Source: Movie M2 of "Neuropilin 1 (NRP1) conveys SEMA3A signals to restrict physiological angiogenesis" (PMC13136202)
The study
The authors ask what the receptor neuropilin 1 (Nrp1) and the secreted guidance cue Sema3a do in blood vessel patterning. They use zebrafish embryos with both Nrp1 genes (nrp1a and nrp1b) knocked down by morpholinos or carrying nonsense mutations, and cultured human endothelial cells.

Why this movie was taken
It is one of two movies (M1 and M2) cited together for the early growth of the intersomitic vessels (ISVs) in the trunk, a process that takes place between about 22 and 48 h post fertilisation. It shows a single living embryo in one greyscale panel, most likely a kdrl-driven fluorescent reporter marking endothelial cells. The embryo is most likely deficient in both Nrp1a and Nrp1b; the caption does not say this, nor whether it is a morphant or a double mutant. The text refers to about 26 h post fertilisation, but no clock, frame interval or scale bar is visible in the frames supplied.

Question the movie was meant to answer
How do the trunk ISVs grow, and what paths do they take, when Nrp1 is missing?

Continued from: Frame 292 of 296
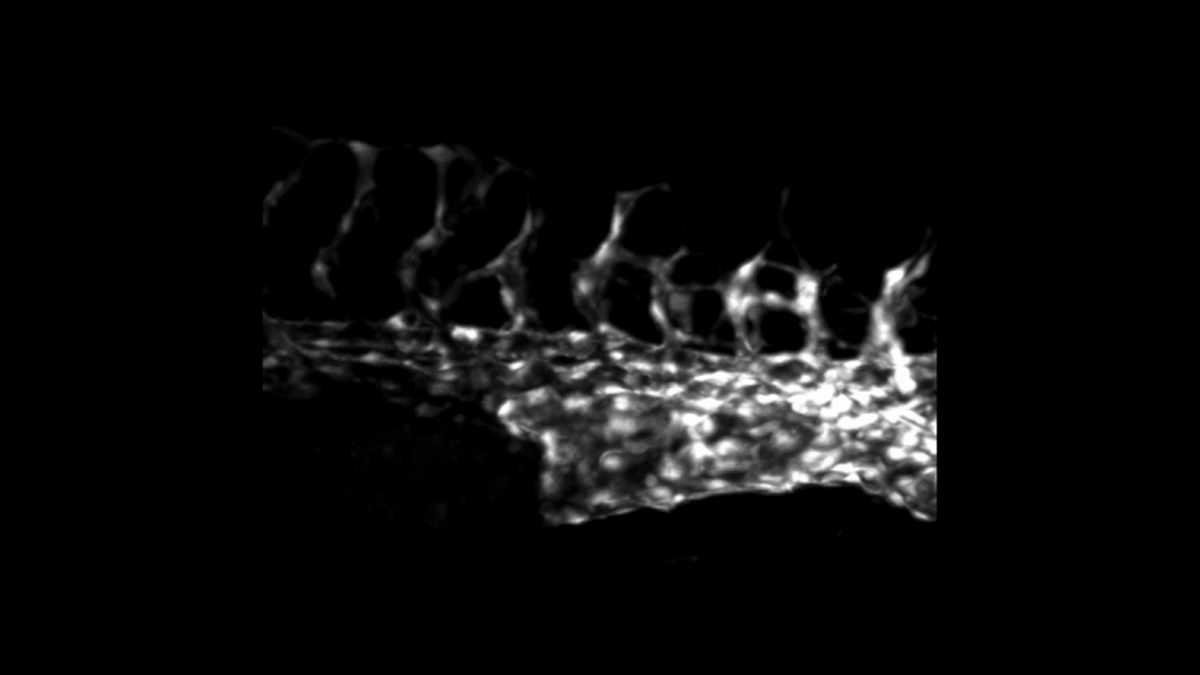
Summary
Endothelial tip cells leave the aorta, climb toward the dorsal roof and join into a longitudinal vessel. In other embryos, Vegfa drives this climb, while semaphorin–PlexinD1 signalling shapes the paths of sprouts. Times are frame numbers, because no clock or interval is given; the 296 frames hold 69 distinct time points.

At frame 1, separate sprouts already stood at roughly segmental spacing, and the aortic roof was interrupted between trunk and tail. By frame 78, leading trunk tip cells had reached the roof and branched, several tail sprouts hung at mid-height, one pair was forming a bridge, and a strand spanned the aortic break. By frame 155, roof cells had joined over about three segments, with a thread to a fourth, and the bridge was solid. Soon after, one trunk sprout lost its root on the aorta. By frame 232, a trunk side process had become a low strand to its neighbour's base, while the roof vessel had thinned and had a mid-trunk gap. By frame 262, four neighbouring sprouts in mid-trunk and tail appeared linked well below the roof; by frame 292, further roof links had faded.

Meanwhile, venous endothelium smoothed the plexus's ventral edge, and blood-island cells loosened. Cells in the aorta stayed almost still, apart from one jump near frame 240, until about frame 280; then they were exchanged between time points, so flow probably began late.

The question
The movie answers this in large part. In this presumably Nrp1-deficient embryo, sprouts start, and several reach the roof and join (frames 78 and 155), so initiation, climbing and tip-cell recognition are not abolished. Their paths are abnormal: tail sprouts pause, extend sideways and build lasting bridges, while roof links stay incomplete and later fail (frames 155, 232 and 292). A companion movie in the same format, probably the control, starts from similar sprouts but forms regular, unbridged vessels and a roof vessel along nearly the whole field by about frame 155. Two clocked companion movies show the same contrast at higher magnification, one regular and one with stalled, cross-linked sprouts. Genotypes are inferred from pattern, not labels. Persistent cross-segment links favour faulty guidance over transient probing, consistent with weakened Sema3a–Nrp1 confinement; reduced Vegfa response could contribute to the uneven climbing. Somite boundaries are unlabelled, each movie shows one embryo, and left–right overlap could mimic some links.

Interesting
First, low bridges outlast roof junctions. Endothelial cells may be redistributing into early, stable links, starving dorsal ones. Late flow is another possibility: initial roof linking does not need flow, but in svep1-deficient embryos with reduced flow most roof gaps arise when existing links regress (PMC8977097). I am fairly sure of the pattern and unsure of the cause. Nuclear and junction reporters, with microangiography, would show cell movement and lumens; blocking flow in controls would test whether perfusion selects links.

Second, a strand grows from the venous roof past the aorta by frame 78, follows a bridged sprout's flank, thins by frame 232 and is not distinguishable at frame 292. It could be a transient arteriovenous connection, but its path better suits an early venous sprout; such sprouts normally contact intersomitic vessels and often let go again (PMC6737902). I am fairly sure it persists, but not that it is hollow. Arterial and venous reporters, with dye injection, would tell.

Third, most lasting bridges lie toward the tail, close to the early break in the aortic roof. Confinement may be weaker there, slow sprouts may have longer to meet, or a poorly joined aorta may leave tail sprouts unperfused. My confidence is low, with one embryo. Stage-matched siblings, scored by segment with labelled somite boundaries, and somite-specific Sema3a rescue would separate these.

